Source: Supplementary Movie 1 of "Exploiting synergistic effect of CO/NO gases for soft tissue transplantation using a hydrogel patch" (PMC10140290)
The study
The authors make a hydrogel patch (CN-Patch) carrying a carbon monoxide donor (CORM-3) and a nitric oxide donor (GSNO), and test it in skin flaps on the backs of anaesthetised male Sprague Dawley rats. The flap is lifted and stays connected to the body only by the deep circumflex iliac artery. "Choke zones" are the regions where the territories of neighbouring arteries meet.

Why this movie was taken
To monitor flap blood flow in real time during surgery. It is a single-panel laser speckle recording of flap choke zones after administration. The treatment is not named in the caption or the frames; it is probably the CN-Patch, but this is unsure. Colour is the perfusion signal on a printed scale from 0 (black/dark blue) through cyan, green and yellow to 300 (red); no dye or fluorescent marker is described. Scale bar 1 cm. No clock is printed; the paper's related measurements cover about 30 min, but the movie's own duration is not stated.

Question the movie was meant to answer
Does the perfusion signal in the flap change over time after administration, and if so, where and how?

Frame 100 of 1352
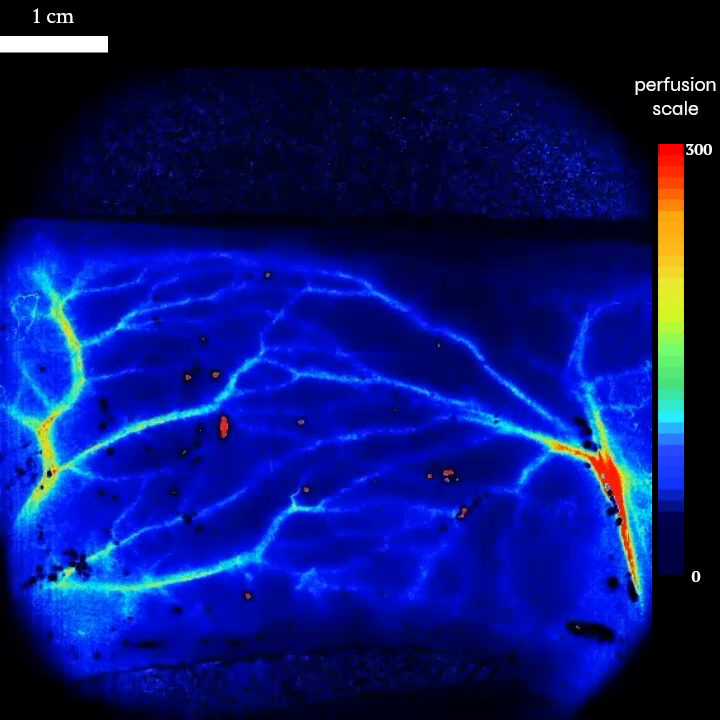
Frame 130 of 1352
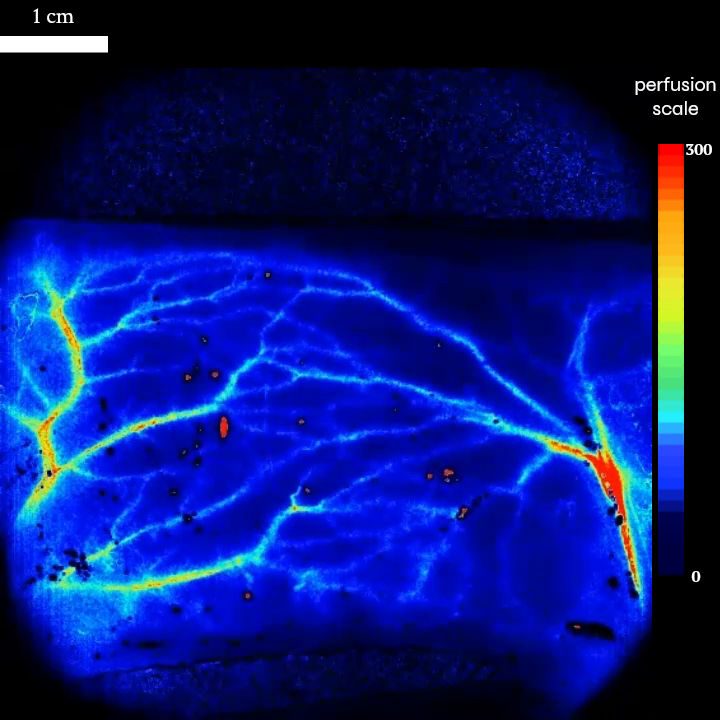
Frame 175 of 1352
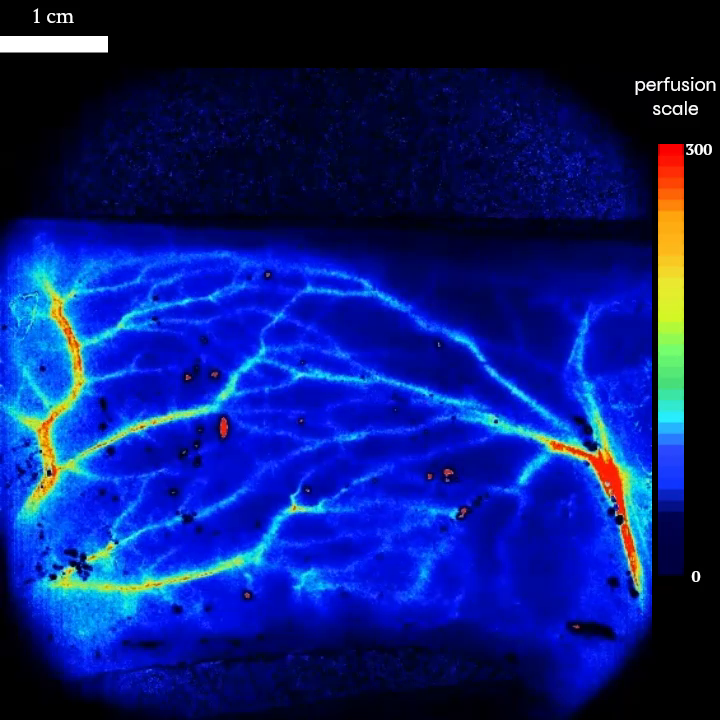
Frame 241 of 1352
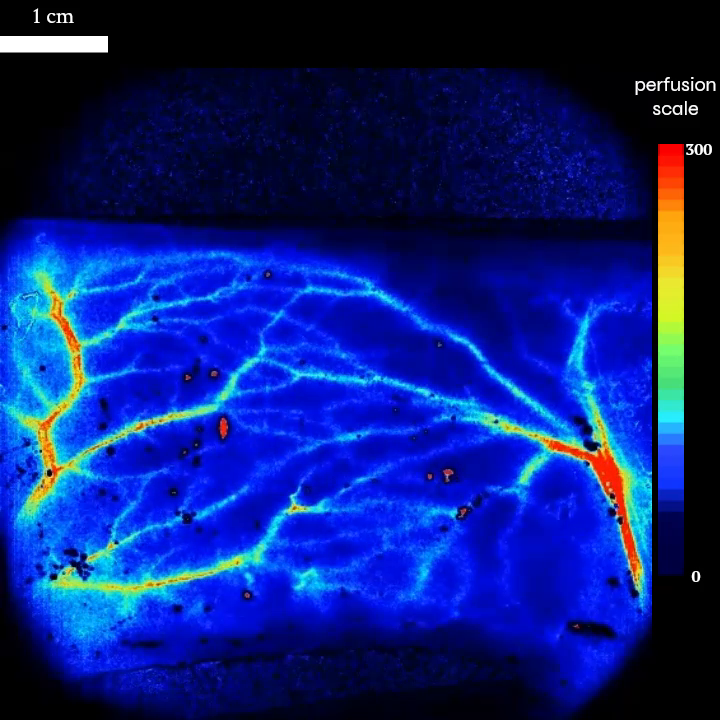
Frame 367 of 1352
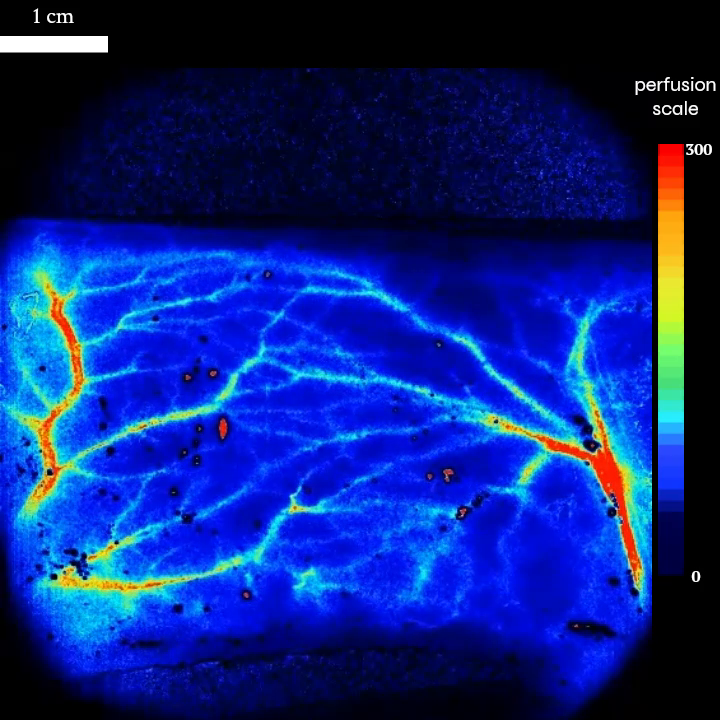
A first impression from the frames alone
Flow rises at the far end first and reaches the pedicle branches later. Seen: from about frame 85 the far-side edge trunk climbs steeply and is in the upper range by frames 130-193. The short side branch and upward pedicle branch are then nearly flat, and rise mainly from frame 231 onward. Established: a pressure rise passing through one inlet should reach near branches at least as early as far ones. Arteriolar dilation can also spread upstream by endothelial conduction or by flow-induced NO release. Inference: resistance may have fallen distally first, with dilation then ascending toward the pedicle. Alternatively, the far trunk may have another inflow or may be a vein. Pedicle saturation hides the earliest inflow change.

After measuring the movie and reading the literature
Far vessels brighten before pedicle side branches
In one rat skin flap, after liquid was put on it, the blood-flow signal rose early at the far end, in the middle and in the root of the main branch, while the side branches beside the supplying stem rose later; the cause of this order is untested.

No control movie, pressure record, raw speckle data or clock exists, the treatment is unproven, and this is one flap. What follows is an order of events, not a mechanism.

Raised flow in a tissue fed by one stem could appear first near the stem or far from it. Here the named contrast holds: 6 of 6 segments of the far trunk reach a tenth of their rise at frames 85-91, and 4 of 4 segments of the short side and upward pedicle branches only at 136-196. Peaks agree: the trunk goes from 115 to 200 between frames 70 and 130 while the side branches stay within 5 units. Drift, repeated frames and palette do not explain it.

Two wider claims are weaker. The trunk is first of all 50 segments by only 1-3 unique frames, and its lower part was already climbing during administration. And the pedicle side is not uniformly late: 41 of 50 segments start by frame 106, including the root of the first branch (100-106) and the near upper long branch. Of 15 segments within 1.2 cm of the pedicle, 8 are late and 7 are not. The stem is saturated.

Did dilation climb toward the pedicle? Onset is well ordered by distance from the pedicle (rho -0.85), better than by distance from the visible drop (0.57; only 0.37 on the connected path). That supports a distal-first order and counts against simple local dosing. But the order is not a wave: the root starts before the stretch just beyond it (x=540-502, frames 145-175), and the late side branches are not upstream of the far trunk. Percentage onsets are also biased late near the bright, saturated stem.

My best account (45%) is regional dilation of treated and distal beds, with the root following almost at once and skin beside the pedicle joining later. Liquid application is visible at mid-flap; drug spread is inferred. The main unresolved rival is that the far trunk is a vein or has its own inlet or outlet: it is about 1.1 mm wide, leaves the field, and rises while the vessel joining it falls. Choke veins in this flap are wider than arteries (PMC7061670). Ascending dilation (20%) is not excluded.

The paper reports 15 and 30 min averages and stills, not onset order; Figs 1, 3, 4 and supplementary Figs 9-12 add none. A vehicle flap with raw speckle data and a brief pedicle clamp would decide. Regional hyperaemia after a vasodilator is ordinary, so interest is low.

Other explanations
1. Distal beds dilate first and dilation then ascends. About 20%. For: onset is ordered by distance from the pedicle (rho -0.85); x=540-502 lags the distal conduit. Against: order is not graded toward the pedicle, since the root (100-106) precedes x=540-502 (145-175); the upward and short side branches are not upstream of the far trunk; x=486-290 shows little gradient. Percentage onset is biased late near the pedicle by high baseline and saturation.
2. Far trunk is a vein or has its own inlet/outlet. About 45% as a contributor, compatible with the others. For: it leads everything in 5 of 6 segments, is about 1.1 mm wide in speckle, leaves the field, and its lower part rises during administration while the joining long vessel falls (98 to 88). Against: Methods say only the deep circumflex iliac artery was kept; speckle gives no direction.
3. Recovery from handling or cold spasm. About 20% as a contributor. For: long choke and lower left vessels dip at frames 61-85. Against: the far trunk ends far above its start (110 to 284).
4. Pressure rise through the single inlet. About 10%. For: root rises early. Against: branches of the same stem stay flat.
5. Display artefact. About 10%. Stem saturation hides early inflow; flat side branches are unsaturated and hue agrees on the path.

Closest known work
Nearest: PMC10140290 (source; opened): same preparation and speckle, reports overall rise. Left as new: the onset order among vessels in one movie.
PMC7061670 (opened): rat dorsal perforator flap; choke arteries constrict and choke veins dilate after surgery, veins wider than arteries. Fits a venous far trunk; no topical drug, hours to days.
PMC4981354 (opened): rat dorsal flap with intercostal vein kept, better perfusion; point Doppler over hours to days.
PMC10199301 (opened): papaverine gel on rat dorsal flap, day 7 survival; no minute-scale map in passages read.
PMC7481125 (opened): retrograde dilation from arteriole to pial artery in mouse brain, about 1.6 mm/s; the kind of event proposed, in another organ with diameters measured.
Seven searches showed no onset-order map in a flap; not exhaustive.

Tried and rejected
Distance-from-drop account: weaker than distance from pedicle, so the local-dosing explanation was lowered from 65% to 45%. Smooth wave toward the pedicle: rejected because root precedes x=540-502. 'Far end not first': withdrawn; the trunk leads, by 1-3 unique frames. Unregistered peak traces made the root look later than registered ones. The stem's saturated area is noisy (365, 449, 408, 475 px at frames 61, 100, 115, 154) and cannot date inflow. Matching the movie to Fig. 3e by rotation/flip: no clear match. No clock, so no speeds.

